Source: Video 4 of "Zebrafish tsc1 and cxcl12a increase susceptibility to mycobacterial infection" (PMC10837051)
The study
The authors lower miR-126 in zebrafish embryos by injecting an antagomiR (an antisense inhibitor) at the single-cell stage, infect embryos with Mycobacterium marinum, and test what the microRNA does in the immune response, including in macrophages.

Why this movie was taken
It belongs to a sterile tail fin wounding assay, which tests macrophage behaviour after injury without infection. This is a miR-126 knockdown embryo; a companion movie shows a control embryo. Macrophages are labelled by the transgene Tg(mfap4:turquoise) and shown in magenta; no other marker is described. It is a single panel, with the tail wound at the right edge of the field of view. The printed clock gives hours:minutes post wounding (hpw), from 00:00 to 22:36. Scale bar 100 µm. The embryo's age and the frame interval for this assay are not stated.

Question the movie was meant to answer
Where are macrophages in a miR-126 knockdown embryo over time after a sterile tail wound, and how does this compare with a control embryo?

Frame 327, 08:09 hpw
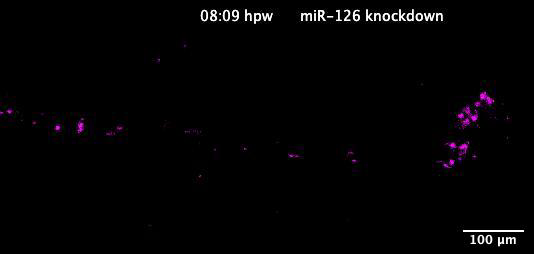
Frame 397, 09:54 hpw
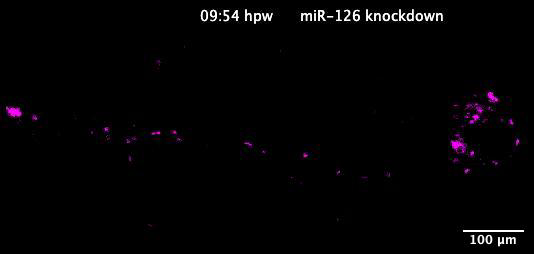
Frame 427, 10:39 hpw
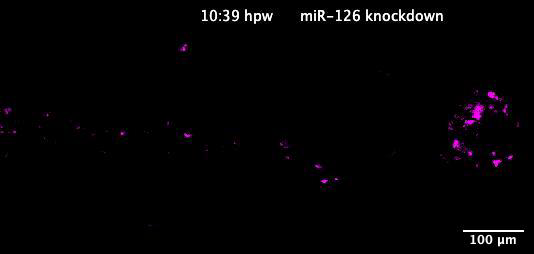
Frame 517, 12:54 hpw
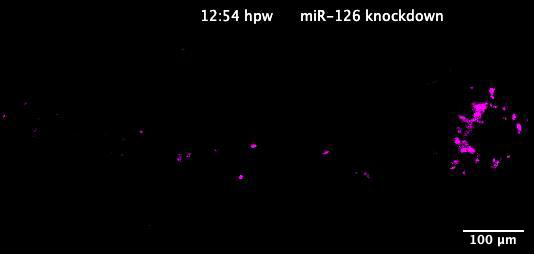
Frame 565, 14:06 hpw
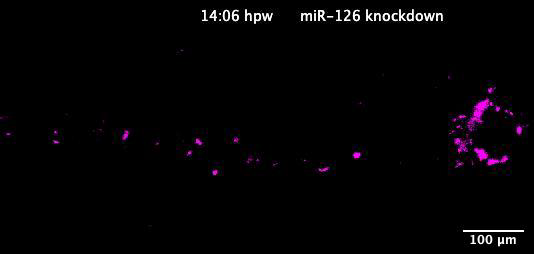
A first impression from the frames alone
Macrophages build a lasting partial ring around tissue they almost never occupy. Seen: from about 06:15 dim cells appear beyond the row, and by 09:54 macrophages partly encircle a patch roughly 50 µm across. The border is repeatedly populated and remodelled for over 12 hours while the inside stays nearly empty, even as labelled area at the wound grows. Cells lie elongated along the curve on the ventral and far sides, as if following a surface. Established: cutting the tail through the notochord can extrude a bead of notochord cells that takes part in regeneration. Inference: the patch could be such a bead, dense regenerating tissue, a fluid space or a repulsive zone. Exclusion by a structure would explain the ring without any chemokine pattern. The earlier summary says the control shows no such ring, so a different cut depth or a miR-126 effect on the wound tissue are both possible.

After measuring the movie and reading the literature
Macrophages ring an empty patch at tail wound
In one wounded zebrafish tail, immune cells gathered around a rounded patch about 60 micrometres wide and almost never showed up inside it for over 12 hours; what fills the patch was not imaged, and a lump of extruded notochord is the leading guess.

What cannot be tested comes first: no brightfield, notochord marker, depth, cut position or second knockdown fish is available. The pattern is seen; its cause is inferred.

In this one embryo, macrophages collect at the cut tail but leave a rounded patch about 62 µm across almost empty. From 9.9 to 20 hours about 198 of 204 frames have no bright pixel (>60) in the patch core, while the surrounding ring is 13-26% occupied. Weak signal (>15), inseparable from compression noise, appears in about 99 of those frames, so cells may occasionally pass at other depths. Larger signals enter in 14 of 328 frames, in ten visits of 3-9 minutes. Re-scattering the same blobs gives so large a gap rarely: 28 of 31 sampled later frames beat chance, and the gap stays in place.

Two details of the first reading change. Isolated cells reach the border by 2-4 hours, before 06:15. The ring stays partial, with a gap of 42-68°. Distal and ventral cells lie along the border; proximal ones only weakly. The patch moves distally at 2 µm per hour without changing size, while a fixed speck barely moves.

The single control fish forms a clump with a brief C shape that fills in. Its gaps beat chance in 12 of 30 later frames and wander. Its group is also half the area, and size-normalised gaps differ little (0.45 against 0.52), so persistence of position separates the movies better than gap size. Nothing follows about miR-126.

A bead of extruded notochord is the leading explanation, about 50%. Such beads form within minutes of deep tail cuts, not after fin-fold cuts, and leukocytes surround an infected notochord without entering. The patch position is compatible. Against it, an extruded bead has left its sheath, leukocytes can infiltrate wounded notochord, and the same lab elsewhere cut behind the notochord. A fold, blister, hole, clot or avoided blastema remain open.

The paper's only figure of this assay, Fig 7G, plots macrophage area; text, Methods and review file do not mention the ring. The nearest paper is the infected-notochord study. What would be new is the sterile stump setting, if the patch is a bead. Searches found no such report. Decisive test: brightfield, notochord marker and z-stacks in control fish with cut depth varied.

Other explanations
1) Folded or curled fin edge, blister, fluid space or hole, with macrophages on the rim: about 20%. For: the far arc is the most distal signal and may be the tissue edge. Against: patch radius stable for over 12 h. Not excluded. 2) Blastema or wound epithelium avoided by macrophages, or attraction to the rim: about 12%. For: brief entries, late encroachment. Against: empty zone and border positions already at 3-6 h, early for a blastema. 3) Blood clot or dead-cell mass: about 8%. For: red cells gather at fin wounds with macrophages close by (PMC13234416). Against: they fall by 24 h while this patch does not shrink. 4) Imaging or display artefact (clipping, focus, projection, compression): about 5%. For: display is heavily clipped, weak (>15) signal occurs in the core in about half of frames, no depth. Against: bright cells all round; void moves with tissue while a fixed speck stays. 5) Other: about 5%. Chance layout: disfavoured in 28 of 31 later frames. miR-126 effect: not a separate physical cause; untestable with one fish per group.

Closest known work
Nearest: PMC4073276 (opened, passages): macrophages and neutrophils accumulate round the E. coli-infected notochord and do not enter, even at 24 h; same exclusion and surface crawling, but infected and sheath-enclosed, not a sterile stump. PMC6167316 (opened, passages): notochord bead on the excised tail stump within minutes, present at 24 h; same place and time, no account of macrophage arrangement in the passages searched. Left as new, if the patch is a bead: macrophages lining a sterile extruded bead for over 12 h. Others opened (passages): PMC7988777 leukocytes contact but also infiltrate wounded notochord; PMC5811212 cuts reaching the notochord give a notochord response, fin-only cuts do not; PMC9828577 bead in tail but not fin-fold cuts; PMC6602581 fin cuts without notochord injury; PMC13234416 macrophages with red cells; PMC8463691 same lab and reporter, cut posterior to the notochord; PMC8566576 and PMC6413720 fin-regeneration macrophages, no ring found.

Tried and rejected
Chance clustering; duplicate frames (none among kept frames); stage drift; growth or shrinkage of the patch (radius slope about 0.08 µm/h); full closure of the ring. Apparent late invasion with a fixed centre was mostly patch displacement (0.0069 to 0.0011 at >60), not wholly. MEASUREMENTS AGAINST OR WEAKENING: weak core signal in about 99 of 204 frames at >15; 15 of 61 sampled knockdown frames do not beat chance and 16 of 60 control frames do; size-normalised voids differ little, 0.52 against 0.45; proximal alignment weak. The occupancy-map hole-filling measure failed its positive control (21 px in the main movie, ring being open) and is not used for the control either. miR-126 search found no notochord link.

